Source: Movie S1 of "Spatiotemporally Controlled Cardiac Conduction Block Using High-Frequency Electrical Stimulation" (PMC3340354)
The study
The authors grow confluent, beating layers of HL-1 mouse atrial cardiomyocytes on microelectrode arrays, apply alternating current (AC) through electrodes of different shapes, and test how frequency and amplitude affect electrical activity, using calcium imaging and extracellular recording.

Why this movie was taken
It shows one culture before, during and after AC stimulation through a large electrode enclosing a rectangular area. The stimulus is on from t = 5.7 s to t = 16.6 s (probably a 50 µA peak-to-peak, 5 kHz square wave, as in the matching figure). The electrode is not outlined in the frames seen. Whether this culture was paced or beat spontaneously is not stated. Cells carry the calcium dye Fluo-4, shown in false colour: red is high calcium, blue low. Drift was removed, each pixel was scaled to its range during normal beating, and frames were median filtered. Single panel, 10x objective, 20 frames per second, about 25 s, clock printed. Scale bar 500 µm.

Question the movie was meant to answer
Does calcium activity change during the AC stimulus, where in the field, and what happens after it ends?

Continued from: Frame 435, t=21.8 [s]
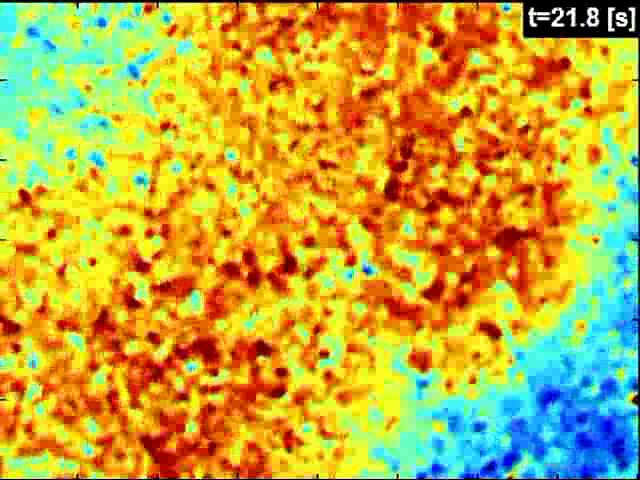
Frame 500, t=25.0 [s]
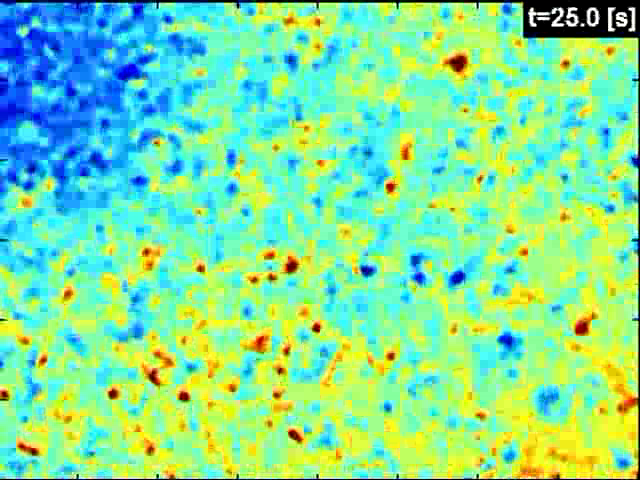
The sheet ends the movie beating as it did before the stimulus. It is now clearing calcium, probably by SERCA and the exchanger, after a wave that left the usual corner at about 24.6 s. That wave crossed the field in roughly 300 ms, without block or an obvious detour, and the cycle is still about 0.6 s. The once-silenced rectangle no longer stands out: its myocytes reach low diastolic calcium with their neighbours, then rise and relax in order of activation, with a swing close to that before stimulation, so any lasting deficit in release or store filling must be small.

A few bright spots stay high through the whole cycle, mostly in the middle and the last-recovering half. Being steady, they are not simply flicker: residual calcium in a few cells or scaling of weak responders could explain them. Along the far half of the border, several cell-sized spots have instead sunk between beats to the bottom of their range, well below their level before stimulation. They still rise with each wave, so these cells respond; lost dye after a membrane leak could explain the lower signal, though movement at the electrode edge remains possible.

Over nearly 9 s since conduction returned, the block has therefore been local and functionally reversible, but its membrane mechanism remains unresolved.

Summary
HL-1 myocytes form one excitable sheet. Action potentials pass through gap junctions, triggering calcium entry and sarcoplasmic reticulum release; SERCA and the sodium-calcium exchanger then clear the calcium. From 0.1 s until AC began, waves entered from the same corner every 0.61 s and crossed the field in roughly 300 ms, about 7 mm/s.

When AC began (5.6-5.7 s), a rectangle of about 1.2 by 0.4 mm fired within one 50 ms frame and excited the surrounding field. From the next wave (6.3 s) its interior showed no transients and sank over about 2 s below its beating minimum, while waves passed around it, 20-30 ms late on the far side. Border cells never relaxed from the onset beat and kept accumulating calcium.

Border calcium began to fall at about 15.8 s, and the wave that left the corner near 16.1 s crossed the rectangle, before the stimulus label ends (16.6 s). The first transients were small; their swing was nearly restored by about 18 s and the diastolic level by about 20-21 s. At 25.0 s the rectangle no longer stood out. Kilohertz AC probably held membranes partly depolarised, inactivating sodium and calcium channels.

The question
Calcium activity does change, and locally. After one evoked beat, transients stop inside a rectangle and calcium rises along its border, while the surrounding sheet keeps beating at exactly its usual rate. The frames at 8.8 and 13.3 s show this against the baseline of 0.1-4.3 s. Conduction then returns with the wave at 16.2 s, and ordinary beating continues to 25.0 s.

For this culture the answer is clear on change, place and reversibility. It is only partial on cause: the movie cannot tell whether interior cells were inexcitable or merely isolated by a blocked border. Nor does it fix the moment of release: the current may have ended, or lost its effect, about half a second or more before the printed mark.

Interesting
1. AC excites before it blocks. The rectangle fired 0.4-0.5 s after its previous beat, and excitation spread outward to meet the sheet's own wave; the corner's rhythm was not reset. This resembles the onset response of kilohertz nerve block [PMC6599251]. Sure for this one onset. Test: vary onset timing, ramp the amplitude and record voltage optically.

2. Border calcium at the far end starts as separate foci that largely merge by about 8.3 s and takes roughly 4-5 s to clear. Spots on the far half of the border then sink well below their earlier diastolic level, yet still rise with each beat. Transient membrane permeability could admit calcium and lose dye. In rat ventricular myocytes electroporation raises calcium at once [PMC9665944]. The border rise is clear; its cause is uncertain. Test: propidium uptake, calcium-free medium, L-type blockers and a ratiometric dye.

3. Just outside the border, beats continue during AC but with a swing about 8-16% smaller, recovering with the first wave across the rectangle; more distant cells hardly change. Electrotonic spread from the affected cells may weaken release beyond the block, but blurred light from silent neighbours could look the same. Fairly tentative. Test: map voltage and unscaled calcium against distance and amplitude.

